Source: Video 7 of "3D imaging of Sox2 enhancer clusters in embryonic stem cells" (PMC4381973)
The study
The authors image single molecules of the transcription factor Sox2 in living mouse D3 embryonic stem cells, to map where in the nucleus it binds stably and how it moves in different nuclear regions.

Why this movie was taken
It is raw data for a two-colour comparison of stable Sox2 binding sites with heterochromatin. The cells stably express HaloTag-Sox2, labelled with the dye JF549 (apparently red), and GFP-HP1 (apparently green), a marker of heterochromatin. No drug treatment is mentioned. Imaging is 2D wide-field with weak excitation and 500 ms exposures, which blur fast-diffusing molecules so that bound ones appear as spots. GFP-HP1 was recorded before and after the Sox2 series, so the green may be a still image overlaid on it (not stated). Two panels, apparently two nuclei; the left panel is black in the last frame, for which no reason is given. The printed clock runs from 0.0 to 262.0 s; many frames are duplicates. Scale bar length is not stated for this movie (2 µm in related figures).

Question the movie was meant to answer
Where do bound Sox2 molecules appear in the nucleus relative to HP1-marked regions, and for how long?

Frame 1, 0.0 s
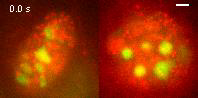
Two mouse embryonic stem cell nuclei each hold HaloTag-Sox2 distributed through the nucleoplasm around compact heterochromatin marked by GFP-HP1. Sox2 is an HMG-box factor that bends DNA and, with partners such as Oct4, maintains pluripotency by binding enhancers. Earlier single-molecule work showed that it alternates between diffusion, brief nonspecific contacts and specific binding lasting roughly ten seconds. HP1 reads H3K9 methylation, and in mouse cells it concentrates at chromocenters, where pericentromeric satellite repeats from several chromosomes cluster. The experiment asks whether stable Sox2 binding falls inside, beside or away from these domains; 500 ms exposures blur diffusing molecules and leave bound ones as spots.

At the start, the rounder nucleus has about five well-defined HP1 foci, probably chromocenters, while the elongated one has a large irregular focus and several smaller or dimmer patches. Sox2 signal is broad and grainy between them, with small puncta toward the nuclear edges that may be bound molecules. So many labelled molecules probably still fluoresce that most sites cannot be separated, and one frame cannot give dwell times. Both signals overlap at several foci, but that is not yet evidence of Sox2 binding there, because wide-field imaging adds Sox2 fluorescence from above and below.

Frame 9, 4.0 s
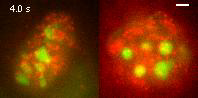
The labelled Sox2 pool hardly changes in these four seconds: Sox2 fluorescence above the local background stays within about 5% of its starting level in both nuclei. The elongated nucleus looks much dimmer because a diffuse background fades, by the same amount inside the nucleus as in the empty space around it. A loss that ignores the nuclear boundary reports neither Sox2 unbinding nor, mainly, bleaching of nuclear JF549. It is steepest in the first one or two seconds, so it may arise as illumination begins. As this veil lifts, the Sox2 already present resolves into grainier patches between the heterochromatin domains, still too crowded to be assigned to single bound molecules.

The large HP1 focus seems to empty of Sox2, but its Sox2 signal still roughly equals that around it and is stronger at one tip. The foci of the rounder nucleus also match their surroundings within about 20%. In a light-sheet stack of an over-labelled cell from the same study, which rejects most out-of-focus light, Sox2 over HP1 foci is about 0.8 to 1.0 of nearby nucleoplasm, so diffusing Sox2 probably enters heterochromatin. The HP1 pattern is unchanged in shape and brightness, as expected of a still overlay, so it says nothing about heterochromatin movement.

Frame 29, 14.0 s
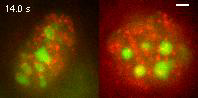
The labelled Sox2 pool now shrinks in both nuclei, probably by bleaching: above the local background it falls by about a fifth in the elongated nucleus and an eighth in the rounder one over these ten seconds. The smooth nucleoplasmic Sox2 signal of the rounder nucleus breaks up gradually into small puncta between the HP1 foci, consistent with bound molecules emerging as the diffuse background falls. The puncta change pattern between neighbouring time points, which may reflect binding turnover, bleaching or noise, so they give no dwell times yet. Sox2-rich patches at two edges of this nucleus persist while dimming over the ten seconds. These may be groups of nearby sites that successive molecules occupy, rather than single long-bound molecules.

Sox2 over the central HP1 focus of the rounder nucleus and the large focus of the elongated one falls somewhat faster than in the nucleoplasm beside them. The large focus ends just below its surroundings, while one lower focus of the rounder nucleus keeps about a fifth more than its own. Differences this small in a wide-field image, where molecules above and below add signal, do not yet show that heterochromatin excludes Sox2.

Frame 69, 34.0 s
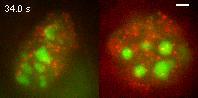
The labelled Sox2 pool has thinned enough for the rounder nucleus to show separate puncta between its HP1 foci and along its upper edge, probably bound molecules or small groups of them. Bleaching remains the likeliest cause, since the diffuse signal fades in both nuclei, somewhat faster in the elongated one.

The lower HP1 focus that had kept strong overlap loses about a fifth of its Sox2 signal between about 17 and 24 s, against about a tenth in the nucleoplasm. Its overlap then looks nearly gone, but its Sox2 has only come level with its surroundings; a few bound molecules bleaching or unbinding may have added to the general fade. A small overlap spot stays off-centre in the upper large focus through 34 s, so Sox2 may contact heterochromatin there, although a molecule above or below it would look the same.

Patches at the nuclear edge and beside the large focus of the elongated nucleus also last about 20 s. Since specific binding lasts roughly ten seconds, repeated occupancy of clustered sites is plausible, but not resolved here.

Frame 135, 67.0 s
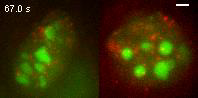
The remaining labelled Sox2 is becoming restricted to fewer places, and single sites now switch on and off against the general bleaching. In the rounder nucleus, Sox2 beside the upper large HP1 focus appears within one frame at 49 s, holds for about 17 s and is lost within about a second near 66 s. Such steps suit one or a few bound molecules arriving and then unbinding, bleaching or leaving focus. A compact spot between the central and upper large foci strengthens from about 48 s and is still bright at 67 s, which outlasts brief nonspecific contacts, although several molecules could share it. A broad patch in the upper nucleoplasm holds until about 54 s, then fades.

Off-centre overlap in the upper large focus persists throughout, an exception to the tendency of the clearest spots to lie outside or beside HP1 domains. In the elongated nucleus, Sox2 at the large focus's tip weakens after about 54 s, while Sox2 beside its upper focus strengthens.

At 50.5 s the elongated nucleus and the empty space around it brighten equally, then fade within a few seconds, repeating the start of the record. This is background, not Sox2 returning; recording was probably interrupted there, so stays that span it may be longer than the clock shows.

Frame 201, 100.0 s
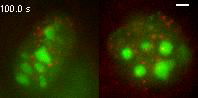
The labelled Sox2 pool is becoming so sparse that losing a few molecules can empty a region, although bleaching still sets the overall decline. In the rounder nucleus, the Sox2 patch at the edge near the left HP1 focus dims slowly, then its inner part is lost within one frame at 99 s, consistent with its last labelled molecule or two bleaching or unbinding; a fainter part nearer the nuclear edge remains. The compact spot between the central and upper large foci loses about a third of its signal around 72 s but stays at the same place through 100 s. That could be one of several molecules leaving while others remain, or steady exchange at neighbouring sites. A separate spot above it is visible from about 74 to 88 s, shifting slightly, so it is probably one or two shorter visits.

Sox2 over the left and lower-left HP1 foci is now no stronger than around them, yet a spot persists off-centre in the upper large one. In the elongated nucleus, Sox2 persists beside the upper focus and starts to appear at the opposite rim of the large focus from the tip. At the tip itself it fades by about 98 s, while a spot just outside it is visible. This again favours heterochromatin borders without proving exclusion.

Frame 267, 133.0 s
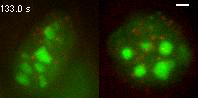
The labelled Sox2 pool keeps shrinking, probably still by bleaching, but heterochromatin borders gain Sox2 spots that then hold their places. In the rounder nucleus, a punctum appears at the rim of the lower-left HP1 focus within one frame at 103.5 s and is still there at 133 s. Another occupies the gap between the two large foci until about 125 s, and a close neighbour is visible from about 127 s, so successive molecules probably use nearby sites. In the elongated nucleus, Sox2 at the rim of the large focus away from its tip strengthens and becomes steady from about 120 s, while a spot just outside the tip is lost in one frame at 114 s. Signal also persists beside the upper focus.

Elsewhere Sox2 is less lasting. The faint remnant at the left edge of the rounder nucleus brightens at about 105 s and is gone by 108 s. A patch in the upper nucleoplasm is prominent from about 108 to 116 s and weaker afterwards, and Sox2 at the upper edge fades by about 130 s. The spot between the central and upper large foci dims near 128 s but recovers. Off-centre Sox2 in the upper large focus drops by about a third near 110 s, then stays level, so contact with heterochromatin remains possible.

The diffuse brightening of the elongated panel at 100.5 s is again equal inside and outside the nucleus, so it is background.

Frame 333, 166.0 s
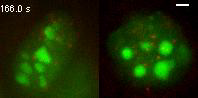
The remaining labelled Sox2 now marks a few small sites, several at heterochromatin borders, while bleaching probably continues to thin the pool. In the rounder nucleus, a punctum at the rim of the lower-left HP1 focus and another in the gap between the two large foci both hold their places through the whole interval. These stays far exceed the roughly ten seconds known for specific binding, so either one molecule stays unusually long or, more likely, successive molecules use nearby sites. In the upper nucleoplasm the earlier broad patch fades, while a smaller one stands out from about 140 s and is lost near 158 s.

In the elongated nucleus, Sox2 at the rim of the large focus also stays steady. A second spot just outside it switches on at about 138.5 s and off at 146.5 s, an eight-second visit compatible with specific binding, although bleaching could have ended it. The signal beside the upper focus holds to about 160 s, then weakens, and a faint spot near the opposite nuclear edge persists to 166 s. The brief brightening at 150.5 s is equal inside and outside the nucleus and is background.

A similarly persistent spot, clearest from about 146 to 158 s, lies just outside the rounder nucleus, perhaps dye or non-nuclear protein, so persistence alone does not prove DNA binding.

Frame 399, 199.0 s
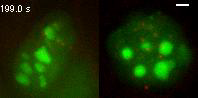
The few Sox2 molecules still fluorescent now end their stays in clear steps, and these losses stand out more than the overall fading. In the elongated nucleus, the punctum at the rim of the large HP1 focus, steady for more than 70 s, is still there at 193.5 s and gone at 194 s. A one-step loss suits a single molecule or dye unbinding or bleaching, but other work puts mean specific Sox2 binding near 12 s [PMC6037474], and with that mean very few stays would last so long. Either this is an exceptionally stable molecule, or others had taken turns at the site and only the last loss is seen.

In the rounder nucleus, the long-lasting punctum at the rim of the lower-left focus is lost in one step at 168 s. Sox2 appears on the opposite side of that focus at about 171 s and is gone by 180 s; the gap and distance suggest a new arrival rather than sliding. The signal between the two large foci persists, slightly shifting, while Sox2 above the central small focus peaks near 193 s. Off-centre overlap in the upper large focus fades to about half.

The spot outside this nucleus nearly vanishes around 176 to 184 s and returns by 199 s, which shows that recurrence alone does not prove rebinding to DNA.

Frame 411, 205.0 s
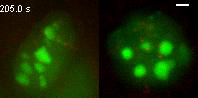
The labelled Sox2 pool itself changes little over these six seconds, although the elongated nucleus seems to light up. At 200.5 s this nucleus and the empty space around it brighten by the same amount and dim again within a few seconds, so the change is background, probably after an interruption of recording, and not Sox2 binding or entering the nucleus. The difference between nucleus and surroundings stays small. Sox2 near the edge opposite the upper focus is clearest around 203 s, then faint at 205 s.

In the rounder nucleus, Sox2 between the two large HP1 foci holds its place and fluctuates by about a fifth from frame to frame. At this spacing, blinking, noise or a small focus change explains such fluctuation as well as rapid exchange of molecules. Sox2 above the central small focus fades gradually, while overlap at that focus's lower rim persists. Sox2 in the upper nucleoplasm weakens within about two seconds of 199 s, through unbinding, bleaching or defocus. The spot outside the nucleus also fades after 202 s, so fading alone does not report release from DNA.

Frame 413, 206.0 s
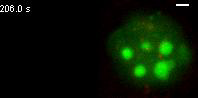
The elongated nucleus drops out of the record here, and this is almost certainly the end of its image series rather than a cell event. Its HP1 domains, its Sox2 and the haze outside it all vanish together between 205.5 and 206.0 s. Bleaching or unbinding of Sox2 would leave HP1 and the background, and even a dying cell would not erase the fluorescence around it. Sox2 still visible beside its upper HP1 focus at 205.5 s therefore has no observed end, so its residence there can only be given as a minimum.

The rounder nucleus shows no clear change over this second. Sox2 remains detectable between the two large HP1 foci, at the lower rim of the central small focus and in the upper nucleoplasm. Its persistence through the intervening frame fits bound molecules better than freely diffusing ones, which a 500 ms exposure would blur. From here, only this nucleus can inform on Sox2 binding relative to heterochromatin.

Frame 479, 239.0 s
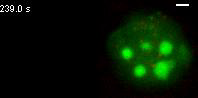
The few Sox2 molecules still fluorescent in the rounder nucleus keep occupying heterochromatin borders, and bleaching probably thins the pool only slowly now. Sox2 signal stays at the rim of the upper large HP1 focus facing the other large focus from 206 to 239 s, though its strength and exact position vary. That exceeds the roughly ten seconds known for specific binding, so successive molecules at nearby sites are likelier than one long stay.

At the central small focus, Sox2 persists at the lower rim and appears nearer its middle late on, then is lost in one step at 239 s, as expected when a last labelled molecule unbinds or bleaches. This is the clearest spot lying over an HP1 domain here, so the rule that foci cores show little Sox2 has an exception, unless the molecule lies above or below the focus. Sox2 at the inner border of the lower large focus comes in bouts: from about 226.5 to 232 s, then again from about 234 s, strong and steady from 236 s. The gap suggests release and a new arrival, but blinking would look the same. Sox2 in the upper nucleoplasm rearranges between time points, as expected of shorter visits or noise.

The spot outside the nucleus fades by about 217 s and is not seen again, consistent with bleaching.

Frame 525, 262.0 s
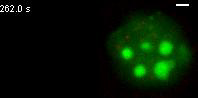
The few Sox2 molecules still fluorescent in the rounder nucleus now show individual arrivals and losses, because almost no diffuse signal is left to hide them. Sox2 at the inner border of the lower large HP1 focus keeps its strength to 247 s and is gone at 247.5 s. Counted from 236 s, that steady stay lasted about 11 s and ended in one step, close to the time known for specific binding, although bleaching could also have ended it. The facing rim of the upper large focus, so often occupied before, empties at about 244 s.

Other puncta occupy the nucleoplasm. One above the central small focus, visible from about 240 s and brightest around 249 s, vanishes briefly at 254.5 s, returns and weakens after about 258 s, which suits a blinking dye as well as exchange of molecules. Another, above the left focus, appears at about 253 s and holds its place to 262 s, at least 9 s, compatible with specific binding, although the record ends before it leaves. Weaker signal near the left nuclear edge from about 257 s shifts position, so it is less convincingly bound. These late sites lie outside HP1 foci, favouring binding away from heterochromatin cores, but too few molecules remain to prove exclusion.

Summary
In these mouse embryonic stem cell nuclei, Sox2 explores the nucleoplasm and binds DNA transiently, while HP1 marks compact heterochromatin, probably chromocenters. At 0 s, labelled Sox2 is too dense for most sites to be resolved. The pool then decays over about 55 s in the elongated nucleus and 70 s in the rounder one, most likely by JF549 bleaching. The elongated nucleus's sudden dimming in the first 4 s, and its flashes at 50.5, 100.5, 150.5 and 200.5 s, are equal inside and outside the nucleus, so they are background and not Sox2. By 34 s, puncta consistent with bound molecules stand out between HP1 foci. Later ones appear and vanish within a frame or two: an 8 s visit from about 138 s, a 17 s one from 49 s, an 11 s one ending at 247 s. A few border sites stay lit for over a minute, notably the large-focus rim of the elongated nucleus until 193.5 s. Its record ends between 205.5 and 206 s. Unbinding, bleaching and blinking cannot be separated here. The HP1 image never changes, so it is a still overlay.

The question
The movie answers partly. Resolvable Sox2 puncta lie mostly in the nucleoplasm or at the rims of HP1 domains, and less often over them. The frames at 34, 133 and 262 s show this best. The strong overlap at 0 s looks lost early, but Sox2 over most foci stays close to the level around them for the first 100 s; in an over-labelled light-sheet cell from the same study it is about 0.8 to 1.0. Diffusing Sox2 therefore probably enters heterochromatin, and what may differ is stable binding. Spots over one large and one small focus mean exclusion is not proven. Visible stays range from a few seconds to more than 70 s, probably with exchange of molecules at the longest. Bleaching, crowding and probable interruptions of the elongated series prevent true residence times from being measured; two nuclei are too few to generalise.

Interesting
1. Sox2 holds the rim of one large HP1 focus without a break from about 120 to 193.5 s, and the rim of another from 103.5 to 168 s, each lost in one step. Mean specific binding is near 12 s [PMC6037474]. Rapid exchange among clustered enhancers, or one exceptionally stable molecule, could explain it. The duration is clear, its cause uncertain: a spot outside the nucleus also persisted. Compare sparser labelling with immobile histone controls, and a DNA-binding mutant.

2. Sox2 spots lie over two HP1 foci: off-centre in the upper large one, fading by about 200 s, and in the central small one until 239 s. Sox2 may bind satellite DNA or accessible chromatin at the focus's surface. Confidence is low, because molecules above or below would look the same. Light-sheet imaging with labelled satellite repeats, plus that mutant, would test this.

3. The two nuclei organise heterochromatin differently: round, separate foci against a large irregular domain with dimmer patches. In other work, ES cells high in NANOG have larger, fewer and more disrupted chromocenters, and differentiation makes them smaller and more numerous [PMC4863740]. Pluripotency state, cell-cycle stage, focal plane or orientation could explain the difference here. The difference is clear, its meaning a guess. Z-stacks with cell-cycle and NANOG reporters in many cells could distinguish these.

